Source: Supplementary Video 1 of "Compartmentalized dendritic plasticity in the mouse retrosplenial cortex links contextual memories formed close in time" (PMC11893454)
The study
The authors ask how memories of different places are allocated to neurons and dendrites in the retrosplenial cortex, imaging the same cells and dendritic segments while mice explore distinct contexts hours or days apart.

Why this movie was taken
It illustrates the two-photon calcium imaging in living, head-fixed mice that can run on a wheel, treadmill or disc. Layer V neurons are semi-sparsely infected with virus carrying the calcium sensor GCaMP6f (greyscale, brighter when calcium rises). The field is most likely apical tuft dendrites, imaged 30-50 µm below the brain surface; images were captured at 15.5 Hz with 920 nm excitation. Single panel. A fixed red outline surrounds a branched region; its meaning is not stated, but it was presumably drawn by the authors to mark dendrites of interest. Playback speed, scale, and whether the mouse was exploring a context or at spontaneous baseline are not given.

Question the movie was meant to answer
How does the calcium signal behave over time and space in the outlined structure and its surroundings?

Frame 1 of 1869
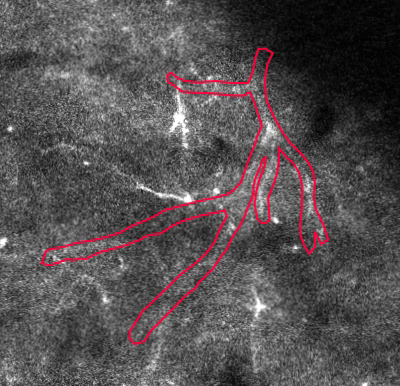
The outlined structure is most likely the apical tuft of a layer V pyramidal neuron, whose soma lies hundreds of micrometres deeper. In such neurons, the tuft spreads through layer 1 and receives long-range and local inputs. Its calcium rises when synaptic NMDA receptors open, when a local dendritic spike opens voltage-gated channels, or when somatic action potentials propagate back up the apical trunk. GCaMP6f reports these rises within tens to hundreds of milliseconds and fades over several hundred. The movie can therefore test whether the branches light up together, as a tree-wide event would make them, or one at a time, as local input would.

At this moment the outlined tree is near rest. Its branches barely exceed the surrounding neuropil, with modest signal where they converge and along two of the shorter branches, so calcium is probably low throughout. Outside it, a thin process and a few compact, branched pieces are much brighter. They may be active, or may simply hold more sensor or resting calcium; one frame cannot separate these. The diffuse haze is probably the summed signal of many unresolved processes, while the dark corner is probably shadowed by a large vessel, so dimness there says little about activity.

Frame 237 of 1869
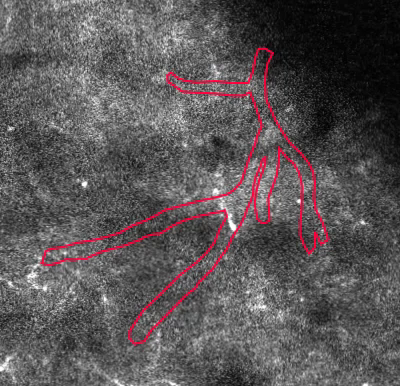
Calcium rises in the outlined dendrites in two different patterns before they fall quiet. First, a line from the main branch point toward the upper long branch lights while the trunk, short and forked branches stay near baseline. Some twenty frames later the trunk, side-branch root, short branch, forked branch and, more faintly, the lower long branch all brighten within a few frames, then fade. Such a joint rise fits a burst of back-propagating spikes or a regenerative dendritic spike; in visual cortex, layer V tuft transients are mostly tuft-wide, and single back-propagated spikes are not reliably detected with GCaMP6f [PMC6974354]. The first line later brightens again, more weakly, without the trunk. It could be a sister branch with its own spike, local input, or another neuron's dendrite.

A thick process beyond the forked tip lights with the multi-branch event, with thin branches sweeping away from it, and outlasts it. It may be a separate dendrite sharing input, or a continuation.

The short process at the fork of the long branches has brightened repeatedly while the tree was quiet, so it may belong to another neuron. Bright branched pieces seen at the start have gone dark, so their brightness was mostly transient calcium. Now the tree is near rest.

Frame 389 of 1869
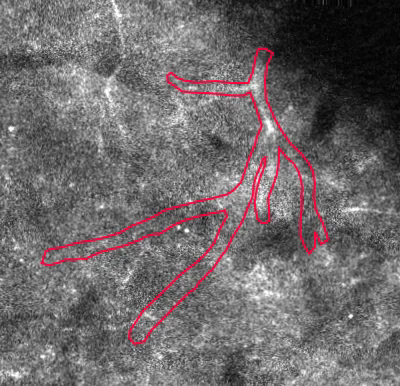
The outlined neuron fires a strong, long event after only a weak one. Early on, the trunk, short and forked branches brighten slightly as the thick process beyond the forked tip flares. After a quiet stretch, the upper trunk, the whole side branch, the short branch and the forked branch become bright together, building over roughly fifteen frames, with a clear line along the lower long branch. The upper long branch stays dark. The slow build suggests repeated spiking or a sustained dendritic spike rather than one spike. The lower long branch therefore behaves as part of the trunk's tree, while the upper one does not.

The forked branch loses its signal first, then the short branch and side branch, while the trunk stays weakly raised even now. Thin dendrites usually clear calcium faster because they have more membrane per volume, though weak renewed activity could also sustain the trunk.

Thin processes in line with the side branch, beside the forked branch and below the short branch light with the tree, and are probably its outer branches. The thick process beyond the forked tip stays dim through this strong event, which favours a separate dendrite. The process at the long-branch fork lights beyond the outline while the tree is quiet, so it too is probably separate.

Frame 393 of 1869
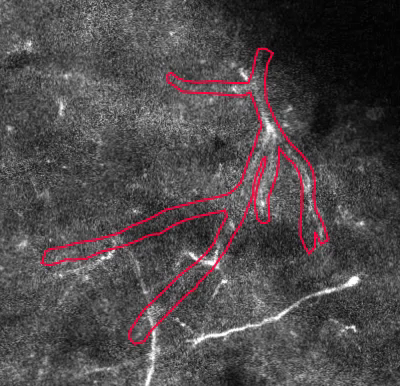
The outlined neuron is probably beginning another event, although the whole picture also changes in scale. The branch point, short branch and forked branch stand out more from their surroundings than four frames earlier, when only the trunk was still weakly raised. Calcium rising from a spike or burst would recruit these branches together in that time.

Several sharp processes appear across the field within the same interval, including a long, smooth neurite ending in a bright swelling and a bent process crossing the lower long branch. Both continue outside the outline, so they probably belong to other neurites; the swelling may be where the neurite turns out of the plane. The process at the upper left disappears.

The neuropil haze falls by about 30 percent, by much the same proportion across the field. A change in display scale or collected light explains that better than simultaneous loss of activity everywhere. The blood-vessel shadows and dark landmarks stay in register, so the same piece of tissue is still in view and a cut to another recording is unlikely. A brief, small depth shift could still add to the abrupt arrival of so many neurites, so their synchrony is weak evidence of shared activity.

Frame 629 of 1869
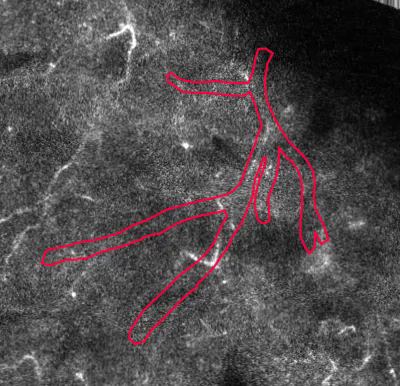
The outlined neuron fires a run of three strong events, then a weak one, and returns to near rest. In each strong event the upper trunk, side-branch root, short branch and forked branch rise together within a few frames, with a fainter line along the lower long branch, while the upper long branch stays dim. The repeated pattern supports one connected tree that includes the lower long branch. Spikes failing regularly in the upper long branch, or another cell's dendrite, could explain its silence. Processes in line with the side branch, beside the forked branch and below the short branch join the strong events again, which suggests that the tree extends past the outline.

The thick process beyond the forked tip is dark in the first strong event, flares with the next two, and flares again while the trunk is only weakly active. It is probably a different neuron's dendrite, turning upward or branching there, that sometimes shares input with this tree.

Other neurites follow their own timing. The smooth neurite with the swelling fades in place over many frames, and a large branching dendrite lights far from the tree and goes dark. The bent process crossing the lower long branch disappears and returns with the same shape, as calcium transients in a fixed neurite would.

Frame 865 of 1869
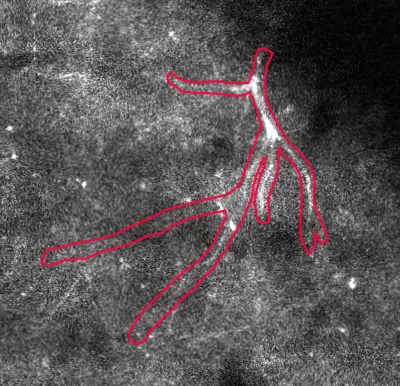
The outlined dendrites show two complementary calcium patterns, each with its own path. First, a sharp line from the main branch point toward the long branches becomes strongly active and continues along the upper long branch, while the upper trunk, side, short and forked branches stay dim. As it fades, those four light together with the branch point and the lower long branch. The line returns weakly on its own; then the trunk group fires a strong double event, its second rise starting before the first has cleared, with the lower long branch clearly lit and the upper one dark.

The upper long branch therefore works apart from the trunk, and spike failure alone cannot explain that, because it can be active while the trunk is silent. The lower long branch follows the trunk instead. The line of the first pattern hugs the upper-long side of the connecting stretch, while the lower long branch's signal runs along its other side, which suggests two processes side by side inside the outline. A second neuron's dendrite or a sister branch with its own spike would both fit.

The thick process beyond the forked tip flares while the forked branch is dim, and stays dim in the double event, again suggesting a separate dendrite.

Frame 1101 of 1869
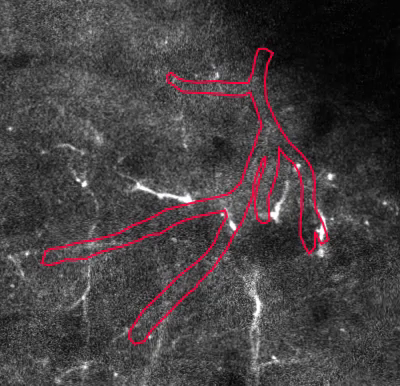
The outlined dendrites switch between the same two patterns again. The trunk, side, short and forked branches clear the last event, fire once more together with a faint lower long branch, then go quiet. The connecting line and upper long branch next light for several tens of frames with the trunk dim, and the first group then returns as they fade. This repetition makes a chance local input less likely and two stable units more likely: either two overlapping neurons or sister branches that each sustain their own spike. In visual cortex, branch-specific transients made up only about 3 percent of layer V tuft events and were small [PMC6974354], so two neurons is the likelier reading if retrosplenial tufts behave alike.

The thick process beyond the forked tip flares with its thin branches during these two first-group events, but was dark at the preceding double one, and it also brightens during the upper-long pattern. It is probably a separate dendrite sometimes sharing input, though a variably coupled continuation is possible.

Now the outlined tree is near rest while several other neurites are strongly active, including a thick one below it. Dark landmarks hold their places, favouring activity in different neurons, but the weaker haze leaves display rescaling or a small depth shift possible.

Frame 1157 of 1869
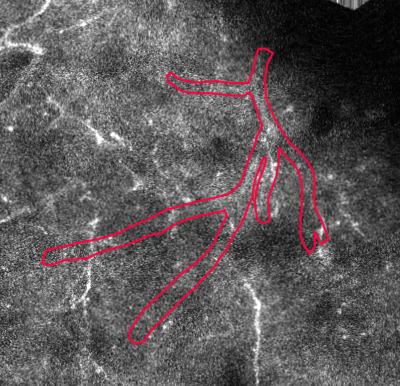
The outlined neuron fires another trunk-group event of the familiar form. From rest, the trunk, the root of the side branch, the short branch and the forked branch light together, and the lower long branch carries a clear, thinner line. The connecting stretch joins more weakly, as expected if the lower branch's process runs through it, while the upper long branch shows no comparable rise. This repeats the arrangement seen in the earlier strong events, so the lower long branch very probably belongs to the trunk's cell and the upper one lies outside the spreading event.

The lower long and forked branches clear early, and a weak trunk signal lingers. By now the tree is near rest, apart from a thin beaded process along the short branch's edge, possibly a separate axon. The thick process beyond the forked tip peaks with the tree but outlasts the forked branch's fading by many frames, which again favours a separate dendrite sharing input.

Elsewhere, one bright neurite fades while a distant branched one appears and stays bright, and a thick one below the tree remains bright throughout. Sustained firing could do this, but the returning registration gap leaves a depth shift plausible.

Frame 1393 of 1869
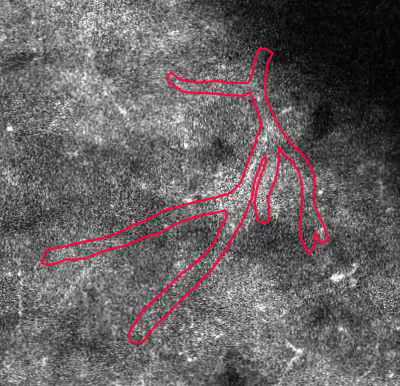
The two outlined units fire alternately, then together. The trunk group starts with a small event that still reaches the lower long branch. The thick process beyond the forked tip then flares, with several branches spreading away from the tree while the outlined dendrites stay dim, and keeps only a weak glow when the trunk, side, short and forked branches next fire strongly. It is therefore probably another cell's tuft.

As that event fades, the connecting line and upper long branch light briefly, then light again more strongly with the trunk silent. Before they have cleared, the trunk group fires another strong event, with the lower long branch and the processes beyond the outline, and then decays, leaving the connecting line bright. The two signals add without either triggering or blocking the other in a visible way, which favours two overlapping neurons over a spike confined to one sister branch, without settling it.

A thin oblique process outside the outline, meeting the connecting stretch, is lit through the later part of this sequence, but it was dark in several earlier activations of the same stretch. It is more likely a crossing neurite than a true branch.

The outlined dendrites are now near rest. The haze around the branch fork is probably unresolved neuropil or out-of-focus activity.

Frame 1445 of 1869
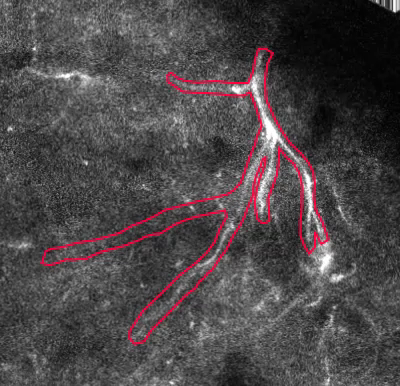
The outlined neuron fires another strong event out of a quiet stretch of about seventy frames. While the tree rests, a smooth neurite away from it lights and fades, and the small process at the long-branch fork brightens alone. Calcium then rises weakly in the trunk junction and forked branch, and by now the trunk, side-branch root, short branch and forked branch are all bright. A thin line follows much of the lower long branch, with a weaker signal in the connecting stretch, while the upper long branch stays dim. This repeats the pattern of the earlier events. The lower branch's signal tends to grow and shrink with the size of the event, so the trunk's spike or burst probably spreads into it each time and simply loads it less.

The thick process beyond the forked tip is already about half way to its peak when the tree has made only a quarter of its rise, and its spreading branches weaken as the tree peaks. That small lead fits a separate dendrite sharing input, though spread between connected branches remains possible.

The haze drops while the tree is bright, as in earlier events, which is probably display rescaling and makes the tree look sharper than calcium alone would.

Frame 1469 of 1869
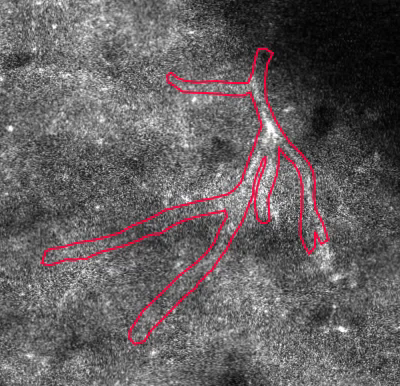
The event is now ending, and the tree clears its calcium from the outer branches inward. The lower long branch loses half its signal in about four frames, the forked tips, forked branch and short branch in about six, and the side-branch root in seven or eight, while the trunk and main branch point take about eleven and are still weakly raised now. A slight rise in the forked and short branches and branch point at the end follows a registration gap, so it is more likely movement than a new spike, though a very small event is possible.

This order fits the faster calcium clearance expected in thin dendrites, with pumps and exchangers working on a larger membrane area per volume. A stronger initial load would also prolong the signal near the branch point, and because that spot is bright enough to reach the display's ceiling at the peak, its slowness is partly exaggerated. The lower branch's early loss fits a thin branch lightly loaded by the trunk's event.

The thick process beyond the forked tip fades too, leaving a diffuse glow. Fine neurites vanish elsewhere as the haze becomes more prominent, so a small depth shift or display rescaling may contribute.

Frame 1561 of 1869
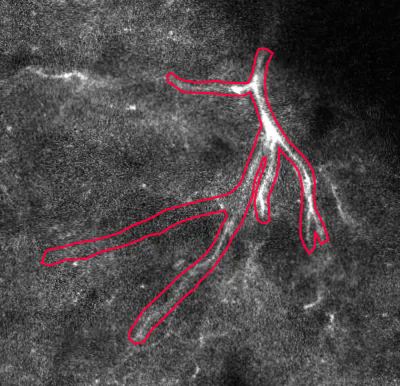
The outlined neuron rests, fires a smaller event, and then a strong one. The smaller event lights the trunk, short branch, forked branch and lower long branch together, at well under half the strength of a strong event in the forked branch. As it clears, the branches return to baseline and the main branch point alone keeps a glow, the same inward retreat as before. That glow is therefore the tail of an event rather than a local input or a spike caught travelling.

By now the trunk, side branch (mostly its root), short branch and forked branch are strongly active again, and a line follows the lower long branch to its tip while the upper one stays dim. The lower branch followed the smaller event too, which argues that it is a regular part of the trunk's tree and not reached only by large spikes.

While the tree rests, other neurites take turns, including the thin process beside the short branch and a beaded neurite away from the tree; their independence fits separate axons or dendrites. The processes in line with the side branch and beside the forked branch light only with the tree, as its own outer branches would. The thick process beyond the forked tip stays dim through both events, which favours a separate dendrite.

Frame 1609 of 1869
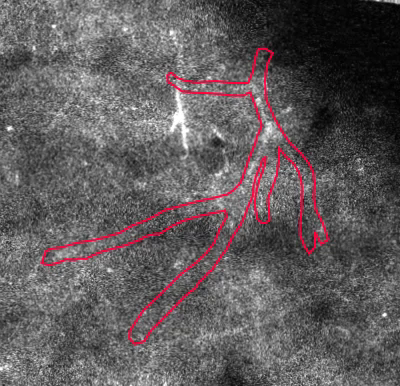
The outlined neuron's strong event decays without a second one, repeating the inward order of earlier events. The lower long branch dims first, while the side-branch root, short branch and forked branch are still raised; the forked branch fades next, then the short branch and side-branch root, and the main branch point holds a shrinking signal until the tree is near rest. This repetition makes faster clearance in thin branches, or a heavier calcium load at the branch point, more convincing than chance movement.

As the tree clears, a branched dendrite passing the side branch's tip lights and stays bright while the side branch dims, so it is probably another neuron's. If movie frames match acquired frames, its signal lasts about two seconds or more and outlasts a single brief GCaMP6f transient, suggesting repeated firing or a long dendritic plateau. Its sharpness also argues against general focus loss explaining the tree's decay.

A beaded neurite away from the tree brightens as the tree fades and then dims, while the process in line with the side branch fades together with the tree. A thin curved process then appears beside the dark vessel spot. The first and last are consistent with separate neurites taking turns; the second with an outer branch of the outlined tree.

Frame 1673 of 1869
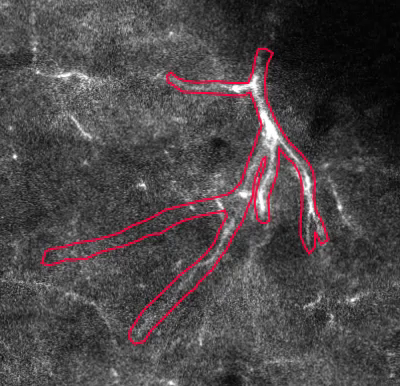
The outlined neuron rests, then fires another strong event. While the trunk stays near baseline and the branch point holds only a faint glow, a group of thin processes radiates across the tip of the upper long branch, brightens and fades. It spreads outside the outline while the rest of that branch stays dim, so it is probably another neuron's dendrite.

The trunk, main branch point, short branch and forked branch are now strongly active, with both prongs lit. Calcium is highest at the side branch's root and fainter toward its tip; the connecting stretch and lower long branch are weaker, and the upper one stays dim. This recurring gradient fits a regenerative spike that weakens outward, although thinner branches also contain less sensor.

The processes in line with the side branch, beside the forked branch and below the short branch light with the tree yet again. Because they have done so at every strong event, they are probably outer branches of the same cell lying just beyond the outline, although shared input could also tie them to it. Other scattered neurites sharpen at the same moment without that history. The thick process beyond the forked tip stays dim. The haze weakens by nearly the same factor over the field, which fits display rescaling.

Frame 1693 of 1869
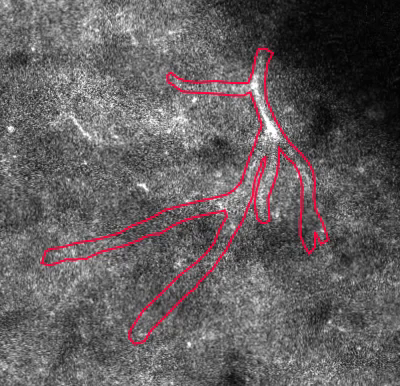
The outlined neuron's strong event is decaying, and calcium again retreats from the outer branches toward the trunk. The connecting stretch, lower long branch and forked tips fade first. The rest of the forked branch and the short branch follow, then the side-branch root, while the trunk and main branch point remain bright. The repetition strengthens the case for faster extrusion in thin dendrites or a heavier calcium load near the branch point. The branch point reaches the display's ceiling at the peak, which delays its apparent fall, but the trunk is mostly below that ceiling and still decays slowly. If movie frames match acquired frames, the trunk has stayed raised for over a second, longer than a single spike usually sustains GCaMP6f, so a burst or dendritic plateau is likely.

The small process at the long-branch fork outlasts the branches around it, again suggesting a separate neurite. Elsewhere, the processes that regularly light with the tree fade with it, but a thin oblique process and a compact one stay sharp, so complete focus loss is unlikely. The rising haze could still reflect a small depth shift or display rescaling.

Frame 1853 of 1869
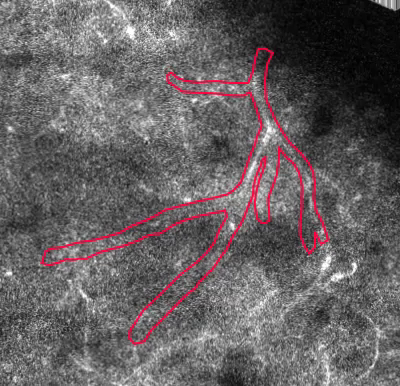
Before the last event has fully cleared, the outlined neuron fires again, then a small event later, and is now just starting to rise once more. The first of these lights the trunk, side-branch root, short branch, forked branch and lower long branch together on top of the trunk's remaining signal. The later one is brief and weak, mainly in the forked branch and branch point. Between them the tree rests. By now the branch point and connecting stretch hold a modest signal and the forked branch and side-branch root are slightly above rest, so both outlined units may be becoming active.

The thick process beyond the forked tip flares with the first event, with thin branches sweeping away, outlasts it, stays dark in the small one, and is now brightening again. Its timing is partly shared with the tree but not locked to it, which fits a separate dendrite receiving some common input. Beside it, a curled process is absent at the first flare but brightens before the second, so it is probably another neurite. Elsewhere, long thin neurites light at different moments, as expected of independent cells.

A registration gap accompanies the second flare. Brain movement, perhaps during running, may have altered focus, so the present brightness of fine processes is less certain.

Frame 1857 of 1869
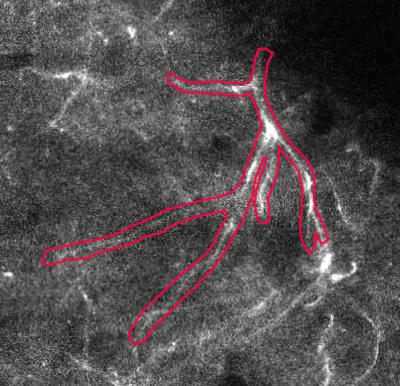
The outlined neuron fires another multi-branch event, although a return to the imaging plane may exaggerate it. Within four frames, about a quarter of a second if movie frames match acquired ones, the main branch point, side-branch root, short branch and forked branch all become bright. This near-simultaneous rise fits a back-propagating or dendritic spike, or a short burst of them, which crosses a tuft faster than the camera can follow. The lower long branch carries a weaker, patchy signal as in earlier events, and the upper one a faint line.

The connecting stretch was already raised and has brightened further, and the upper long branch is above its usual level for a trunk-group event, so both patterns now overlap; this could be one more strongly recruited tree or two neurons active together. The thick process beyond the forked tip, brightening beforehand, is now strong, which still fits a separate dendrite with partly shared input.

Elsewhere, a branched neurite and several thin ones appear as another vanishes, the haze weakens and the registration gap closes. The processes that usually accompany the tree are lit too, which supports a genuine event, but brain movement may have hidden some of the tree's signal just before it.

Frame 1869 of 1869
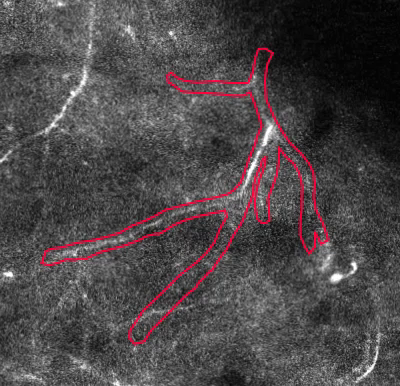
The outlined dendrites' two patterns separate again as the movie ends. The multi-branch event decays: the lower long branch dims first, then the forked and short branches, then the side-branch root, leaving the trunk near rest. The connecting stretch instead stays bright as a sharp line starting at the main branch point, and the upper long branch carries a thin signal that is still growing. Because this stretch was active before the event and outlasts it, faster clearance in thin branches cannot explain the difference. An overlapping neuron is now the likelier reading, though a sustained local spike in a sister branch remains possible. The line begins at the branch point without any matching signal in the trunk, as it would if a second dendrite rises from depth there, or if the sister branch is firing on its own. The lower long branch again fades with the trunk's group, which fits its belonging to that cell.

The thick process beyond the forked tip loses its spreading branches and fades, but the curled process beside it stays bright, supporting separate neurites. Elsewhere, a long smooth neurite appears within about four frames as a nearby branched one vanishes; independent firing or a small depth shift could explain that swap.

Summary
Apical tufts collect inputs in layer 1. Their calcium rises through synaptic NMDA receptors, local dendritic spikes or back-propagating action potentials. The outlined structure behaves as two units. The trunk group (trunk, side, short, forked and lower long branches) fires about twenty clear multi-branch events and a few weak ones, for example at frames 57, 345, 401, 461, 505, 733, 857, 1121, 1341, 1445, 1561, 1673, 1709 and 1857. Processes beyond the outline, in line with the side branch, beside the forked branch and below the short branch, light with the strong events and are probably its outer branches. The second unit, a line from the main branch point along the upper long branch, fires on its own schedule, for example around frames 41, 149, 697, 981 and 1301, and is still bright at frame 1869. Trunk-group events decay from the outer branches inward: half-decay is about 6-7 movie frames in the forked and lower long branches and about 11-12 in the trunk and branch point, where display saturation exaggerates the difference. If movie frames match acquired frames, the recording lasts about two minutes. Display rescaling, registration gaps and possible small depth shifts make some appearances and disappearances uncertain.

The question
The movie largely answers the question. Calcium in the outlined structure is transient and spatially organised: quiet at frames 237 and 629, shared by the trunk group at frames 345, 857 and 1445, and confined mainly to the connecting line and upper long branch at frames 697 and 1869. Many surrounding neurites follow their own timing; a few always light with the trunk, and the thick process beyond the forked tip often does. The movie does not show whether the outline holds one neuron or two, whether events start at the soma or in the tuft, or how activity relates to behaviour or context. It therefore cannot by itself address memory allocation.

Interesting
1. The two patterns divide at the main branch point (frames 697, 1445 and 1869). The trunk and upper long branch do not rise and fall together, and each can fire with the other silent. Two overlapping neurons is the likelier cause, because branch-specific events were rare and small in layer V tufts of visual cortex [PMC6974354], yet a boundary exactly at the branch point also suits one cell with sister-branch spikes. Sparse structural labelling and a depth stack would test this.

2. The lower long branch follows the trunk group in all clear events, with a signal that tends to scale with event size and is lost early (frames 345, 857 and 1445). It probably belongs to the trunk's cell and is more lightly loaded. I am confident of the pattern and fairly confident of the connection. Tracing it in depth, with simultaneous somatic imaging, would test it.

3. The thick process beyond the forked tip is probably another cell's dendrite that often shares input with the tree. About three quarters of its onsets fall within eight frames of a trunk-group onset, some three times more than chance, yet it is silent in nearly half of the trunk's events, including one of the strongest (frame 345), and sometimes flares without them (frame 1193). I am fairly confident it is separate; common input or movement could cause the shared onsets. Tracing it in depth and correlating motion-corrected activity with running would help.

